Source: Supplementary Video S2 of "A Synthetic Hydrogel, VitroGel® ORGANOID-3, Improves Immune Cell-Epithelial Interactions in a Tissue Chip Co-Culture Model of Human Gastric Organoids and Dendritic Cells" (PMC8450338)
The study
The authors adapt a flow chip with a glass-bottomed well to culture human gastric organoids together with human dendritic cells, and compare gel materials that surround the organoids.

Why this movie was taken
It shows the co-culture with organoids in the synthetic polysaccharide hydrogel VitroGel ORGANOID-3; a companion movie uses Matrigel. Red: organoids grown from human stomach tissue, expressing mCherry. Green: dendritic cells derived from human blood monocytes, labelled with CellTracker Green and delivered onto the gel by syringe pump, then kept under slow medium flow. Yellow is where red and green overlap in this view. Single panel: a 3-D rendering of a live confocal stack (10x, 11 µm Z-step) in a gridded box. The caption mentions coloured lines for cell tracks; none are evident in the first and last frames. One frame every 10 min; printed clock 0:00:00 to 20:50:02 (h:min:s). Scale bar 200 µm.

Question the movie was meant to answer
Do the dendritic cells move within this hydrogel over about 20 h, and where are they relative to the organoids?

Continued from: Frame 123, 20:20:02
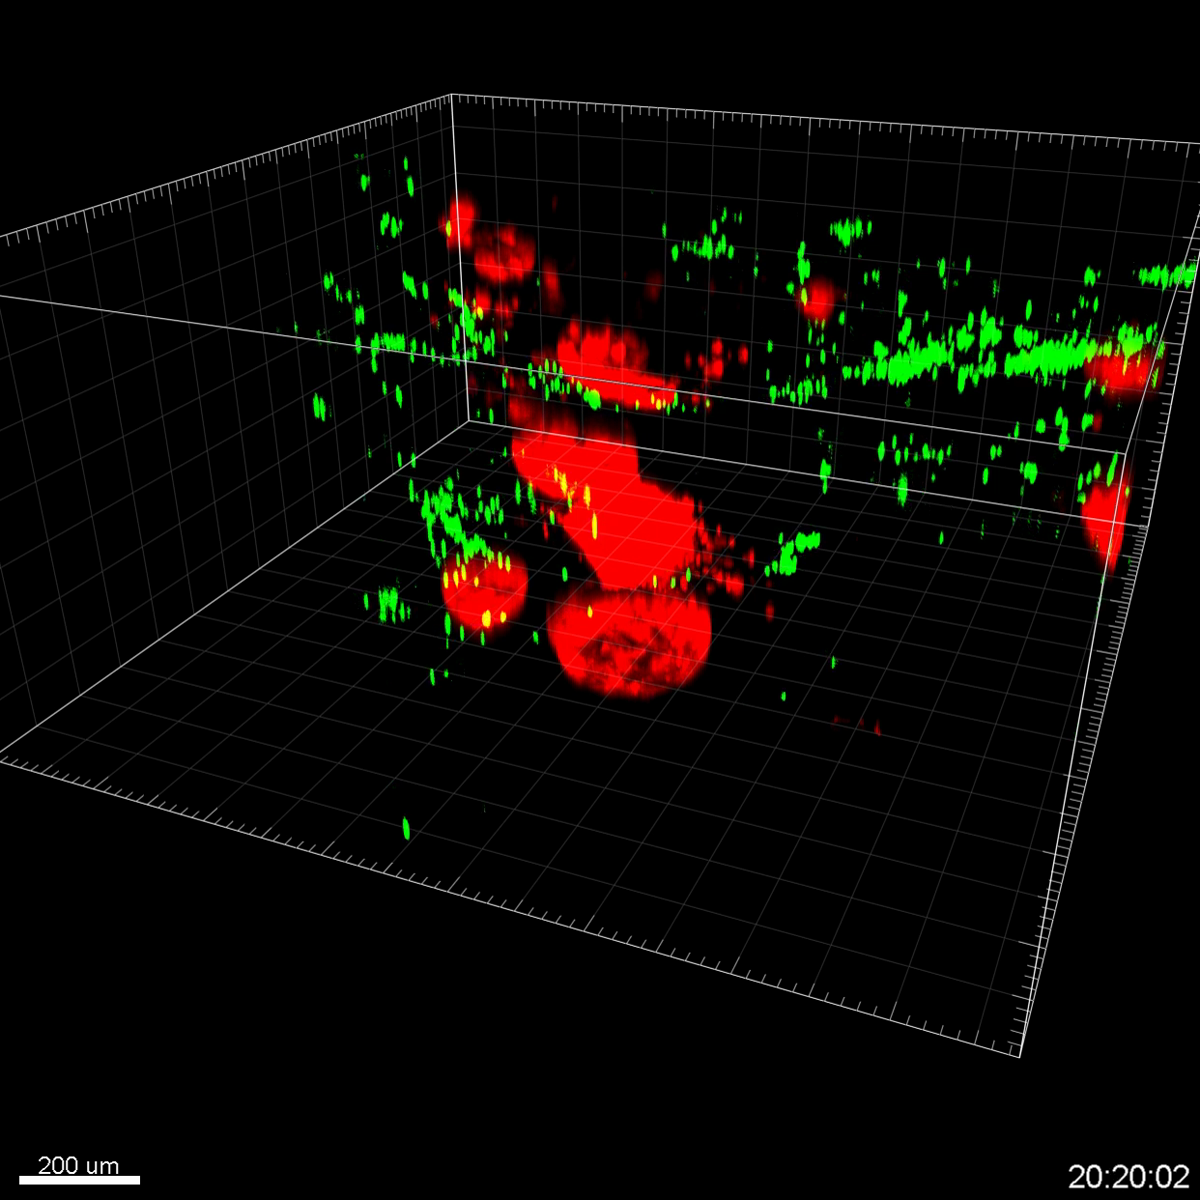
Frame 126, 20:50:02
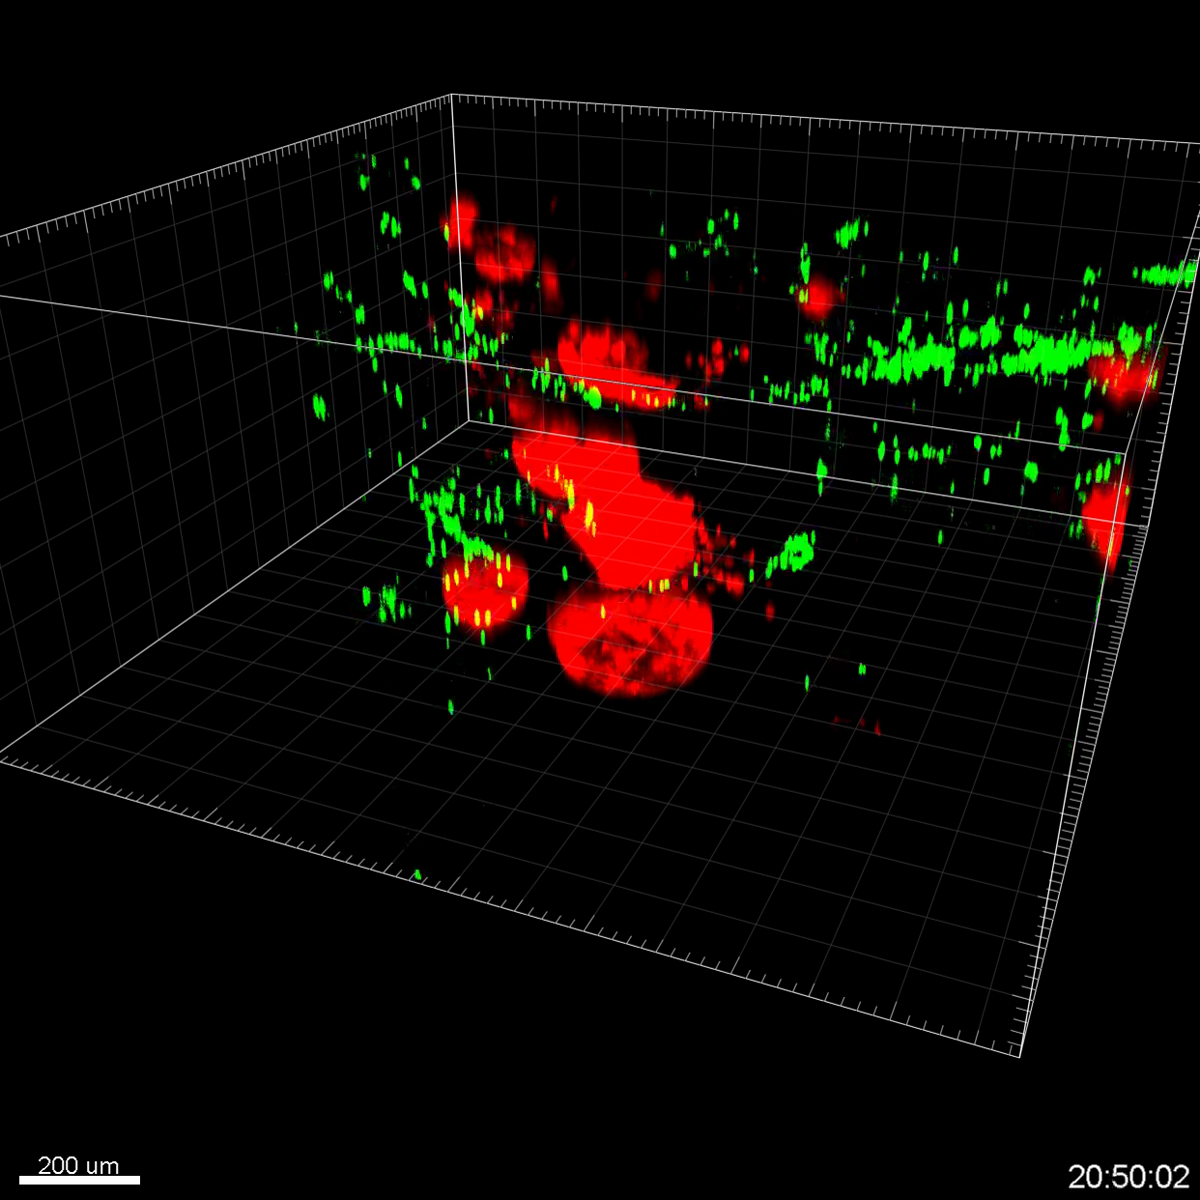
Individual dendritic cells keep crawling in these last 30 minutes. One CellTracker-labelled cell below the small organoid moves about 50 µm away from it. Two beyond the large lower organoid each cover some 40-50 µm: one advances early and then stalls, while the other moves mostly after 20:40. The organoids barely shift, so these different directions and timings fit stop-and-go migration better than flow or gel drift. At roughly 1.5-2 µm/min, they move about as fast as the lone cells followed earlier.

The clump beside the shed fragments rounds up again, with a few cells trailing toward them, so its adhesion stays dynamic without visible uptake. Overlap persists on the small organoid and increases at the large organoids' cleft, suggesting continued contact, not proven entry. The lone cells move away from epithelium, so attraction is not general. What remains of the crowd, about a third of its initial labelled area, stays put: movement is possible here, but only a few cells can be seen to travel.

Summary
Gastric epithelium and dendritic cells share a hydrogel in which cells can crawl only if the mesh and available adhesion permit it. At 0:00:00 the dendritic cells crowd around a few organoids, probably as delivered, and are sparse around the largest ones. Over the first 4 h gel drift dominates, although a cell moves out and back on the fused organoid and a clump loosens by 3:40. From 5:10 to 6:40 several labelled cells travel to the frayed organoid and settle as a clump on its underside. mCherry fragments scatter from two organoids at 5:50 and by 8:20, consistent with shedding. Labelled cells build up beside the fragments by 12:20, then clump, loosen and re-clump. Lone cells cover 125-200 µm between 11:30 and 17:40, and another moves along the lower organoid into the cleft by 14:10. Overlap on the small organoid comes and goes, then more than doubles between 17:40 and 19:00.

The crowd thins from about 3:00 to a third of its labelled area, flattens into a band and loses most overlap with its organoids. Crawling, washout, settling, dye loss and changing depth could all contribute. Before 10 h the sparse side keeps its signal, so dye loss cannot explain it alone; later both sides fade.

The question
Some dendritic cells do move, very probably by crawling. The best evidence is lone cells at about 1.5-2.5 µm/min (11:30-12:20 and 15:50-17:40), in different directions, beside a labelled spot that stays fixed and organoids that shift little. Identities at 10-min intervals are probable, not certain. The gel boundary is not marked, so travel inside the gel cannot be separated from travel along its surface. Net drift reaches about 110 µm for the large lower organoid, about 170 µm for the small one and nearly 200 µm near the crowd, so much displacement over 20 h is passive, and the motile fraction cannot be measured. In the Matrigel companion the labelled cells form a sheet that largely keeps its place and also loses about 40% of its area between 1:30 and 19:30, so thinning by itself is not evidence of migration.

Dendritic cells lie mainly between organoids and at their margins. Overlap shifts from the crowd's organoids (0:00:00) to the small, fused and frayed organoids (20:50:02), but neither contact nor entry is proven.

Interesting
First, the small organoid gains dendritic cell overlap (15:00 versus 20:50) while lone cells elsewhere move away from epithelium. Attraction may differ between organoids, perhaps through chemokines. Confidence is low to moderate. Drift-corrected tracking in thin optical sections, with chemokine receptors blocked, would test this.

Second, epithelial fragments scatter abruptly and then stay put, while nearby dendritic cells clump repeatedly without visible uptake; one labelled cell stays over a fragment for hours. Shedding followed by entrapment is plausible (moderate confidence); whether the dendritic cells ignore or sample the debris is a guess. Viability dyes and high-resolution imaging of mCherry inside dendritic cells would separate death, gel rupture and missed uptake.

Third, the dark spaces within the large lower organoid become more extensive from about 12:20, and its outline, after narrowing slightly, widens from about 240 to 270 µm. Its lumen could be swelling with secreted fluid, or cells could be losing signal. Confidence is low, because depth drift or bleaching could mimic this. Junction and membrane markers, volume measurements, and inhibitors of ion transport would test it.

